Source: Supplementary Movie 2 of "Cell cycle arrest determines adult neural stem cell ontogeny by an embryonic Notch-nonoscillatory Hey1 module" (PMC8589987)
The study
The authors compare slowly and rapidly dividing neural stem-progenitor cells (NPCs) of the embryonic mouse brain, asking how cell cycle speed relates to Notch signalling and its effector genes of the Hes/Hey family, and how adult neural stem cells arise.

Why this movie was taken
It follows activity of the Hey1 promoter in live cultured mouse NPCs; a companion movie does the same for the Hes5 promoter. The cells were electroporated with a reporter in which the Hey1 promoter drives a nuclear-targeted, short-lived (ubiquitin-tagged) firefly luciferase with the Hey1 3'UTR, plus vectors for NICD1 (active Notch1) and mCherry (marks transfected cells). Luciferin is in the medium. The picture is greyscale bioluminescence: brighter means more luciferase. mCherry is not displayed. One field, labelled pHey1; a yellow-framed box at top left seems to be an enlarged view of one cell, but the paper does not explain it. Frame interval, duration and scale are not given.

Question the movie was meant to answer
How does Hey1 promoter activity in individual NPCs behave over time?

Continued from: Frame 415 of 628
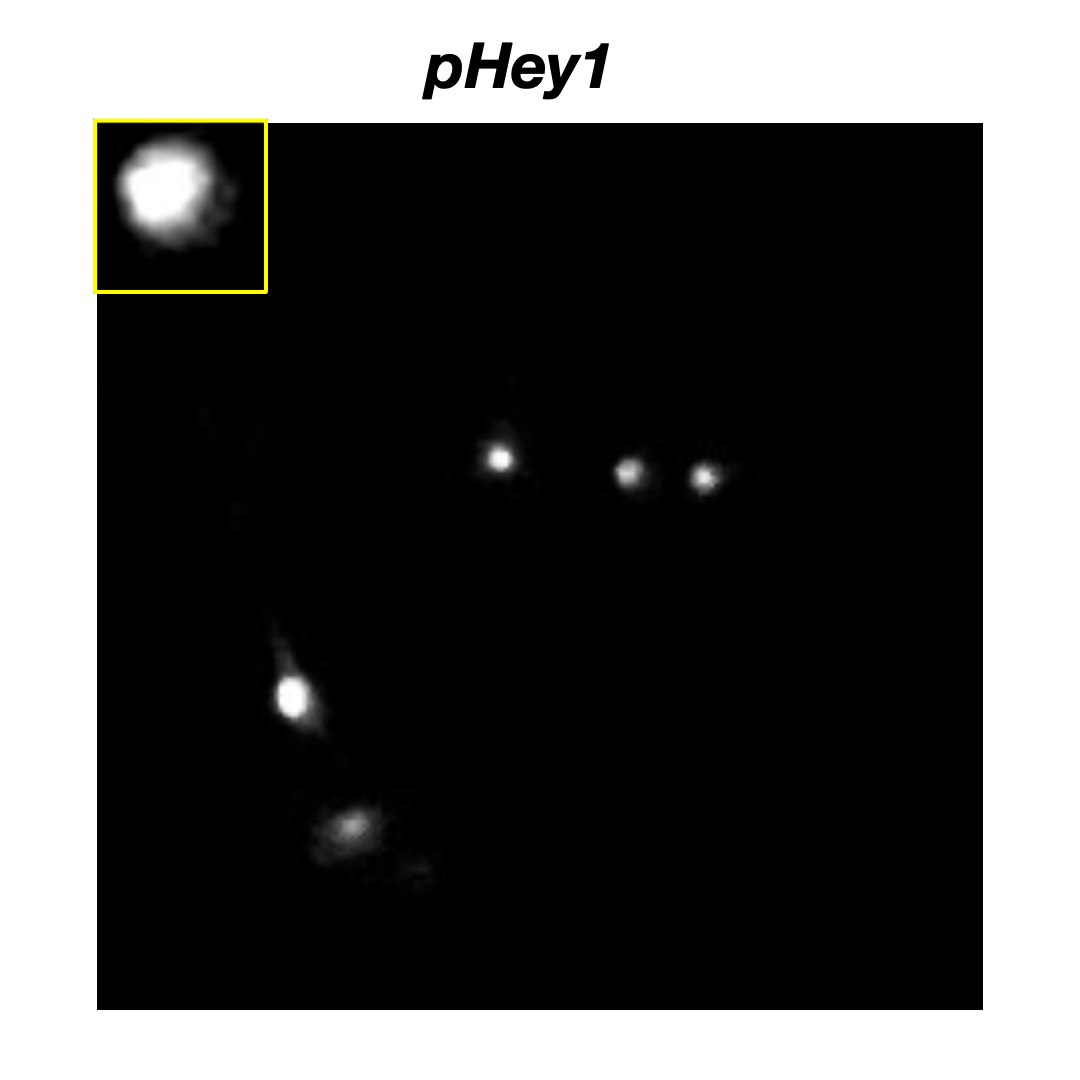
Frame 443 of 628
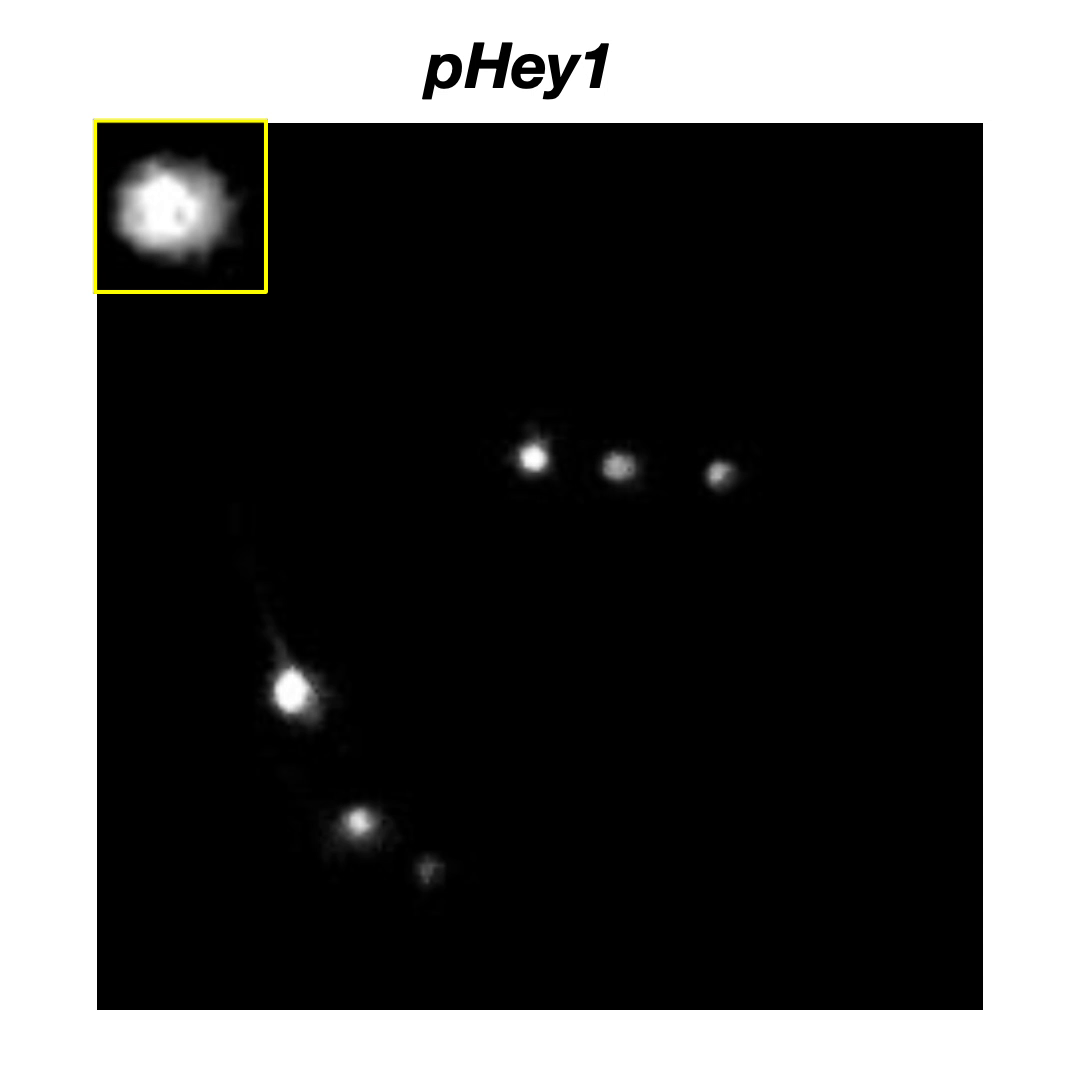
The outermost progenitor shows the clearest fall in Hey1 signal. It loses over a quarter of its light without spreading, and moves away from its neighbour mainly late. Lower expression is plausible, although changing position or focus could contribute. The second-brightest and brightest cells each gain about a seventh, so the changes again run in opposite directions.

The progenitor enlarged in the inset does not share the fall. Its bright core becomes patchier from about mid-interval and is clearly reduced at the end, but its total light is unchanged and its lit area grows by about a third. Luciferase has therefore spread through a broader soma or nucleus, and Hey1 output is sustained.

The second-brightest cell keeps closing on this cell, which creeps toward it. The approaching cell's gain is small and could accompany nearness or reshaping.

In the pair below, the smaller cell gradually becomes visible again, showing that its near-disappearance was reversible. The larger stays diffuse, then compacts and brightens abruptly at the end, when shape or focus could readily concentrate its light. The brightest soma remains stalled. No shared Hey1 pulse appears.

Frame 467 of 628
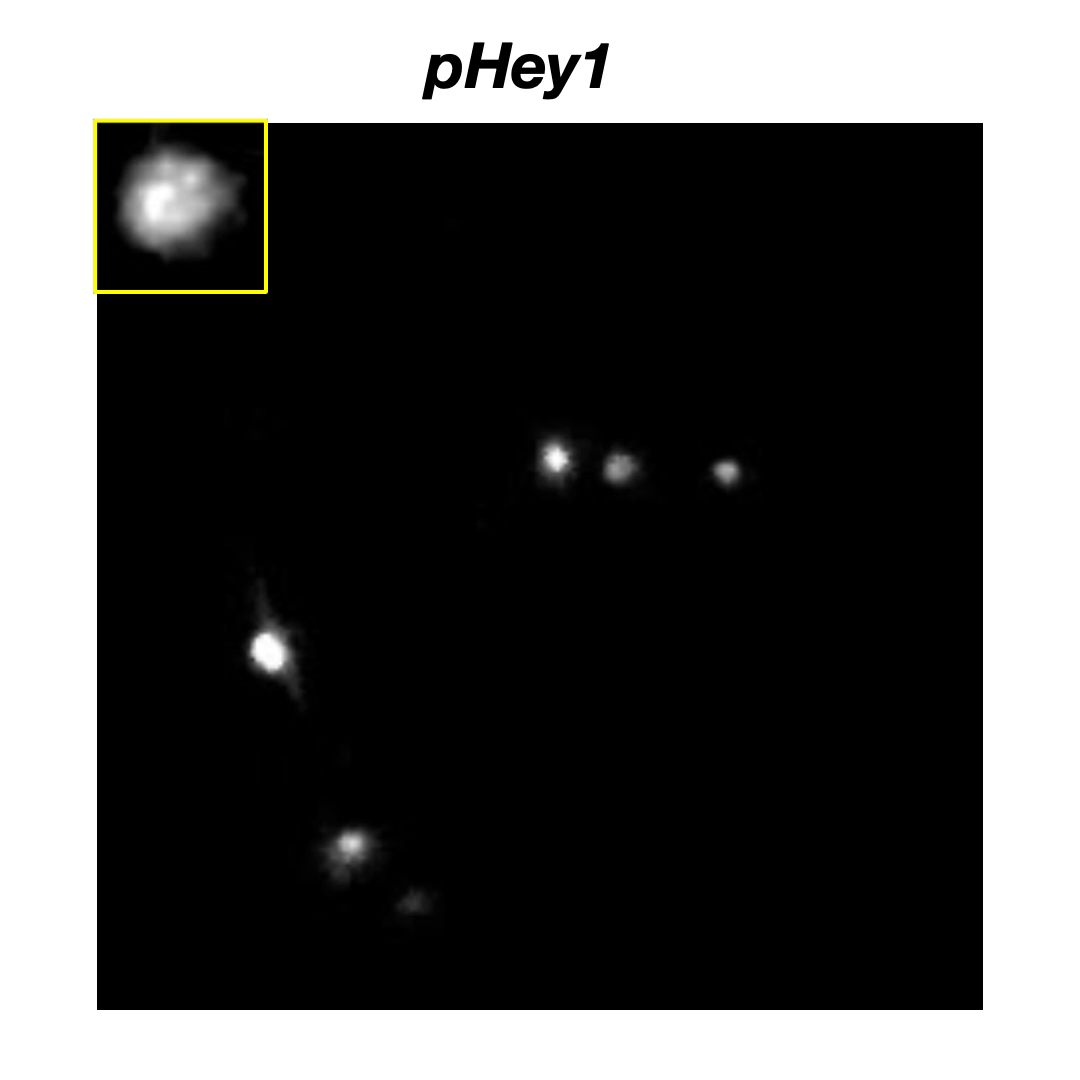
The progenitor enlarged in the inset now shows a real, modest decline in Hey1 signal. Its bright core briefly re-forms before mid-interval, then breaks into patches and ends much smaller. Total light falls by about a tenth while the lit area keeps about the same size and the soma hardly moves. Spreading or migration therefore explains this loss poorly, so a small fall in expression looks likely, though focus could contribute. The cell stays clearly lit, again fitting fluctuation on a sustained level.

The brightest soma ends its stall and moves back along its upper process, mainly in the second half, exposing a lower taper behind it. This further supports nuclear shuttling along a bipolar axis. Its light eases by about an eighth, though still strong, and the outermost cell dims by a similar fraction.

The second-brightest cell stops, briefly dims and spreads, then compacts and advances quickly toward its neighbour, with little net change in light. The larger cell of the lower pair loses its sudden gain almost at once and partly regains it at the end, supporting shape or focus over transcription. Both members retreat together from the brightest cell, as intermittent adhesion or a shared cue might cause.

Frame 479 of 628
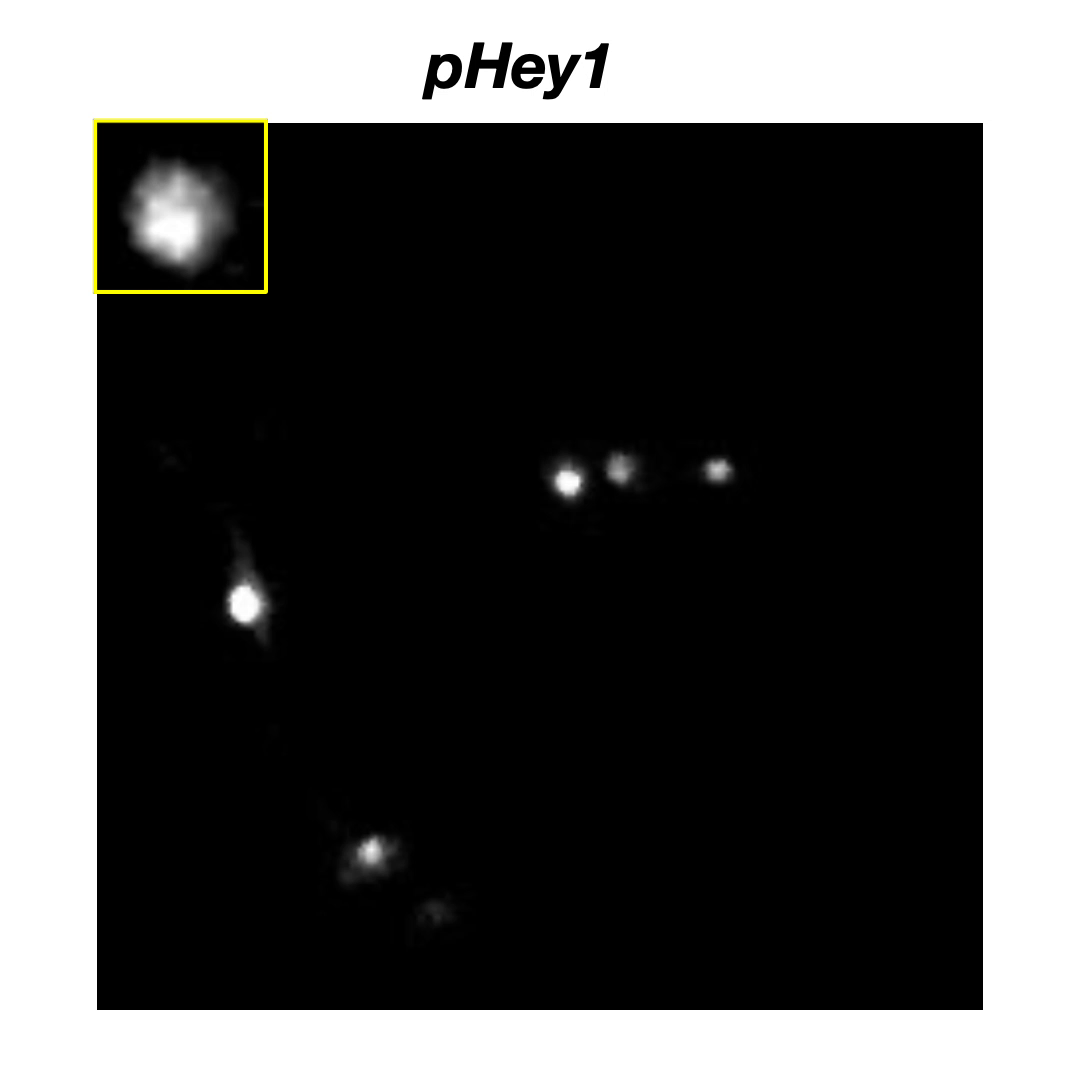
The second-brightest progenitor repeats its spread-then-compact behaviour. Its reporter spot dims and widens for most of the interval, then becomes small and intense abruptly at the end as the soma shifts past its neighbour's flank. So sudden a recovery, coupled to shape and movement, fits rounding or a focus change better than a new burst of Hey1 transcription. Its neighbours do not follow it, arguing against a field-wide focus shift.

The brightest soma speeds up along its upper process. It elongates and looks briefly notched, then becomes compact again as a single body, so the nucleus may be deforming as it is pulled forward. No division is seen, and output stays strong.

The inset cell regains a larger bright core, but its total light does not rise in either the inset or the field; only its lit area shrinks. The core has refilled by compaction, and Hey1 output remains at its reduced level. The lower pair keeps retreating together, the smaller cell fading again.

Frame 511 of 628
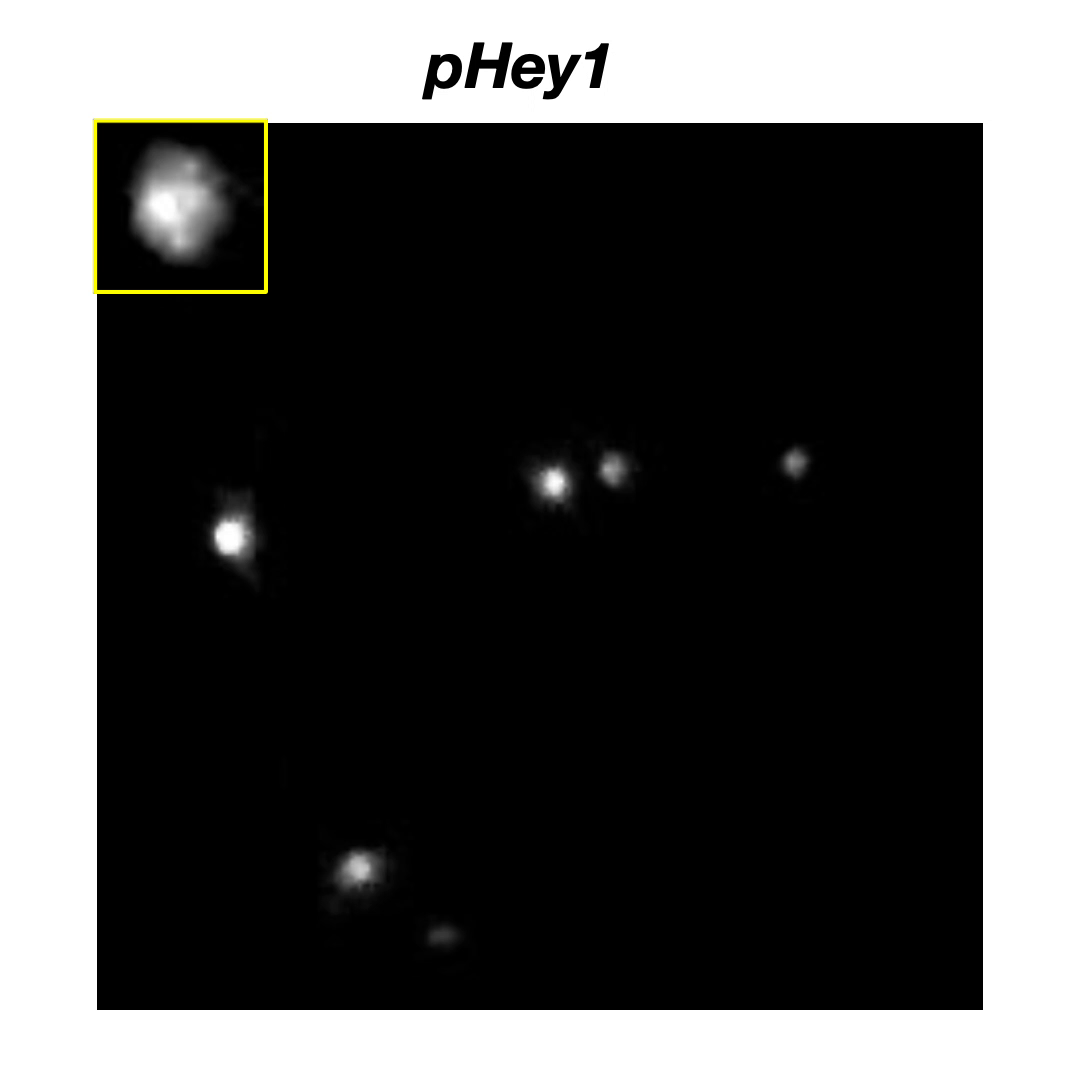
The outermost progenitor starts a rapid solo migration while its Hey1 signal weakens. It stays nearly still at first, then moves quickly away from its neighbour from about a third of the way through, ending compact but with nearly a third less light. Because it does not spread, reshaping explains this loss poorly, so lower expression is plausible, although a change in focus during migration could contribute.

The inset cell's bright core enlarges by mid-interval, then shrinks below its starting size with little change in outline. Its total light stays almost level, so this looks like flicker and redistribution around a sustained output rather than a pulse.

The brightest soma keeps advancing along its upper process, whose long taper shortens into a broad, briefly forked cap while a taper remains below. The leading process may be branching or remodelling; output stays strong.

The second-brightest cell backs slightly away from its neighbour and dims late as its spot softens. The larger lower cell spreads, then recompacts, so its dip was temporary. No shared Hey1 pulse appears.

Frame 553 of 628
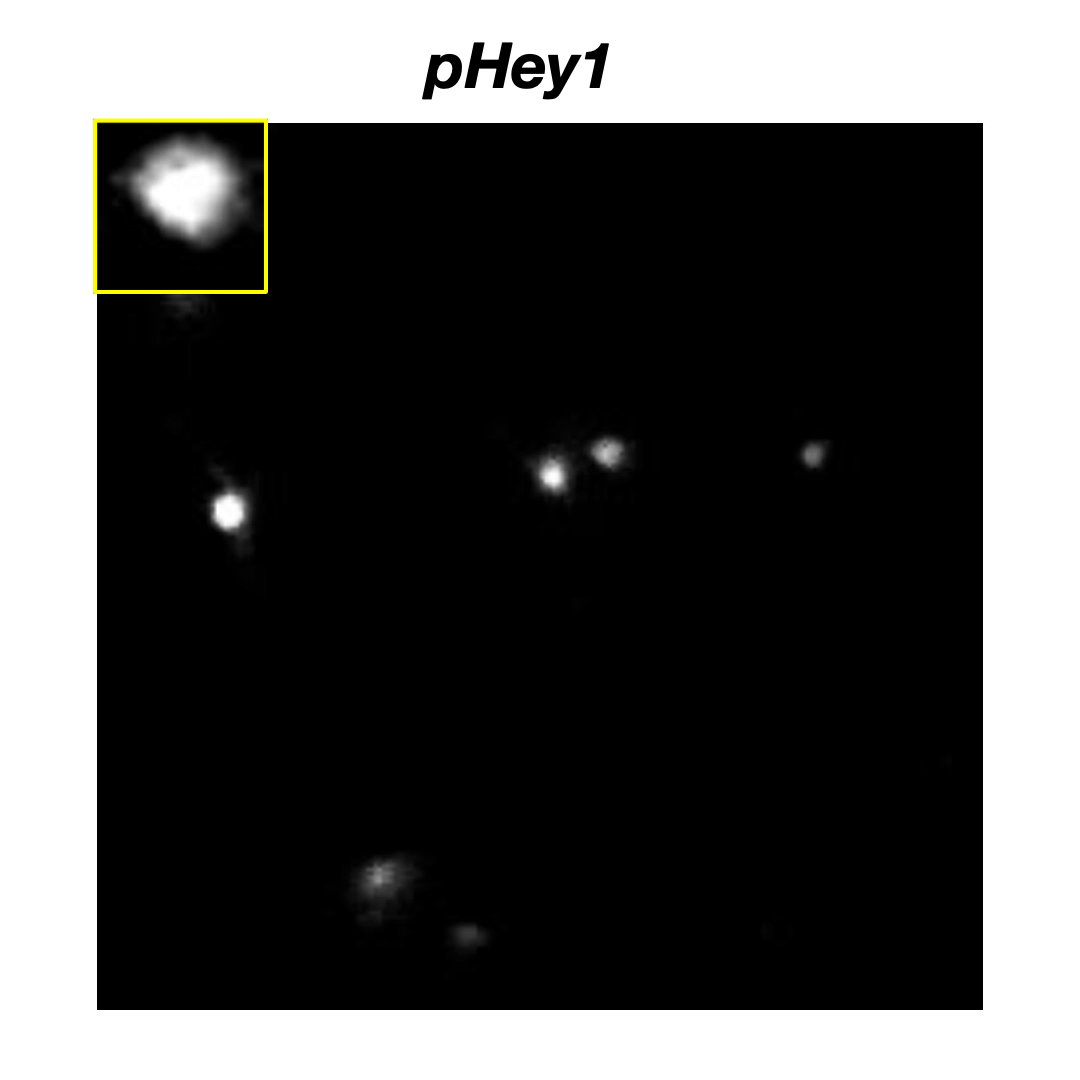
The inset cell makes its strongest recent Hey1 gain. Its bright core expands early, turns patchier, then becomes large and intense from mid-interval, and its total light rises by nearly a quarter both in the inset and in the unclipped field view. The lit area does not shrink, so rounding cannot explain the rise. Renewed expression on a sustained level is likely, though focus could contribute and no period is established.

The brightest soma advances along its upper process in the first half, then stalls, slightly dimmer but still strong. The broad, forked cap gives way to one thin, curved process that later fades, suggesting that the leading process was remodelled rather than stably branched.

The outermost cell migrates outward, dimming by a further fifth, then edges back without recovering its lost signal, so lower expression remains plausible. The second-brightest dips as it softens, then recompacts. The lower pair moves together, its larger member ending diffuse and dim. A faint signal emerging below the inset is probably the hidden dim cell returning, not promoter activation.

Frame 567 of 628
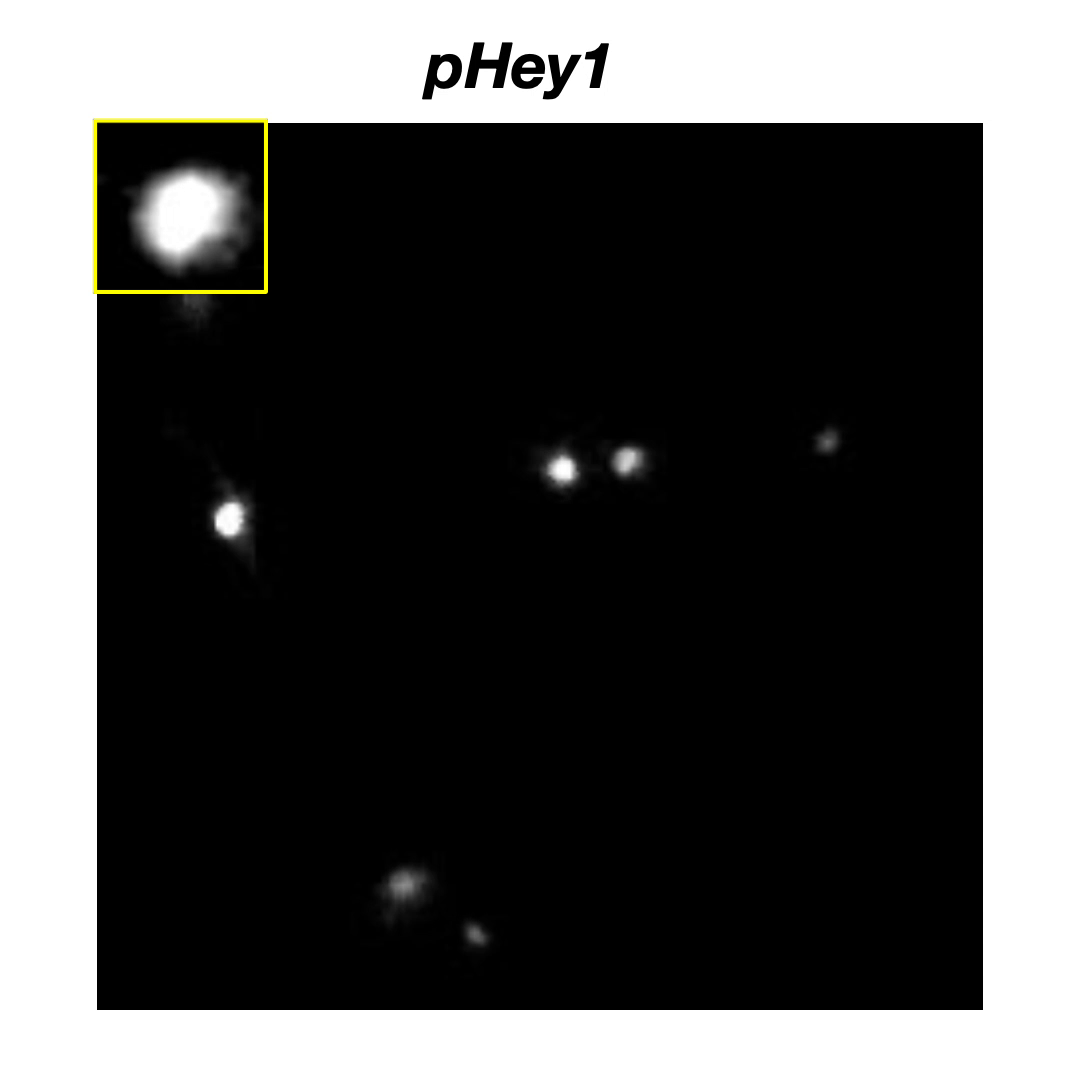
The progenitor shown in the inset sustains and slightly extends its recent Hey1 gain. Its bright core first shrinks a little, then becomes large, intense and less patchy from about mid-interval. The inset is clipped, but the field view of the same cell is not, and there its total light rises by just under a tenth at an unchanged size, so a small further rise in expression is plausible.

The outermost progenitor resumes its outward migration and loses another quarter of its light while staying compact. This strengthens the case for falling Hey1 expression there, though a focus change is still possible. Its opposite course again argues against a shared rhythm.

The brightest soma backs up slightly and elongates, while a thin upper process reappears along its axis and the lower taper lengthens. The process had therefore probably faded below detection rather than been lost, and output stays strong. The second-brightest cell and its neighbour move the same way, the neighbour faster, so their gap widens. In the lower pair, the larger cell approaches its companion, which compacts and brightens late, as reshaping could explain.

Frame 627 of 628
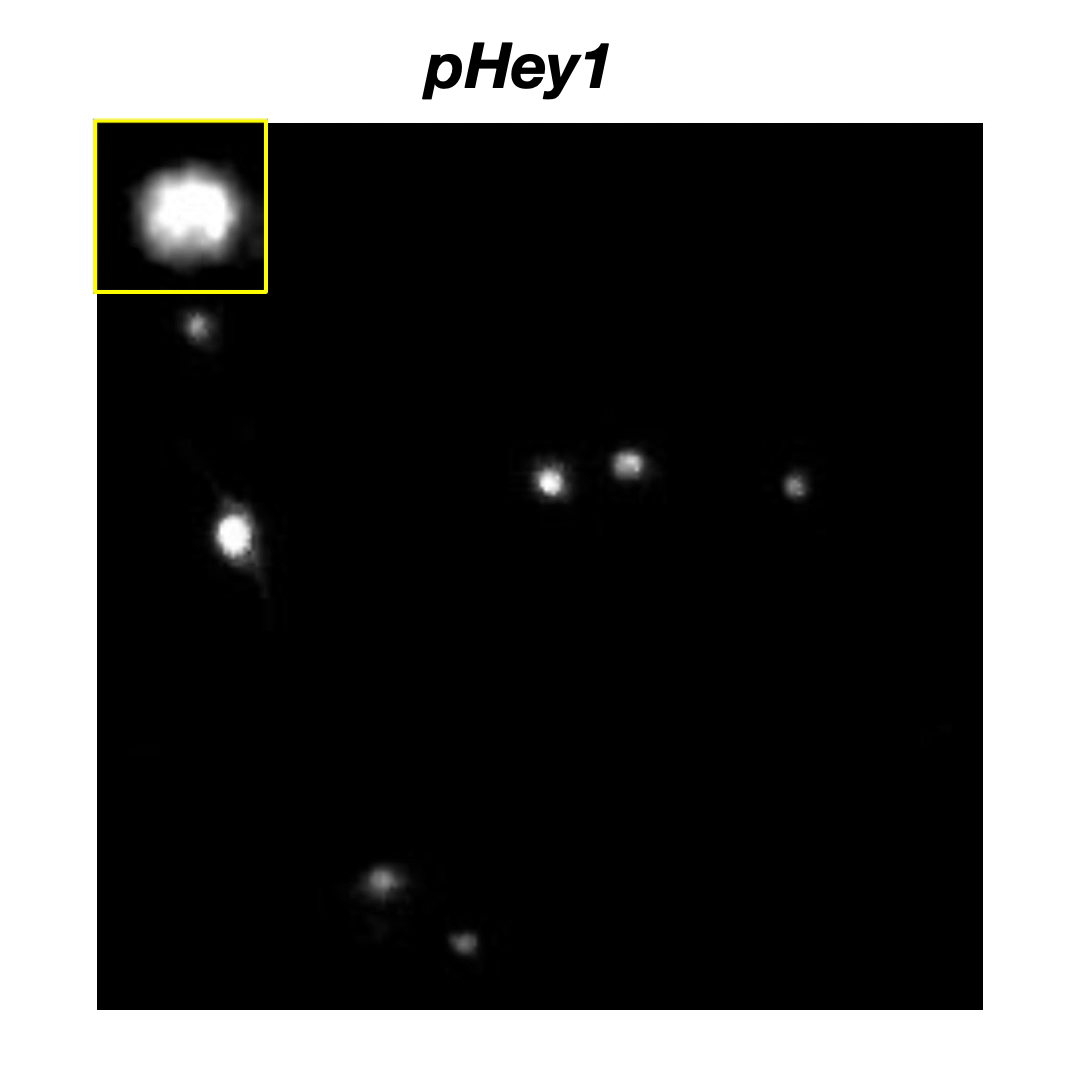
The progenitors reach the end of the movie with Hey1 still on. The inset cell's output peaks early in the interval, then slips back a little as its core shrinks, refills and turns patchy, so its gain has roughly plateaued. The outermost cell reverses, moving quickly back toward its neighbour before stalling, and regains more than half as much light again while staying compact. Its earlier loss was therefore at least partly reversible.

The brightest soma creeps along its lower process while the upper one remains visible, a further step of shuttling along its bipolar axis. Its light rises by about a quarter and its saturated core enlarges, so even this cell's output is not constant. The dim cell below the inset stays diffuse, then becomes compact and brighter only at the end; rounding or focus could explain this abrupt gain. In the lower pair, the larger cell dims and partly recovers.

Overall, Hey1 output looks sustained, with slow, irregular and mostly unsynchronised drifts rather than repeated short pulses. Constant NICD1 drive probably helps maintain it. Clipping in the two brightest cells and focus could still hide small rhythms there, but the inset cell is unclipped in the field view and shows none.

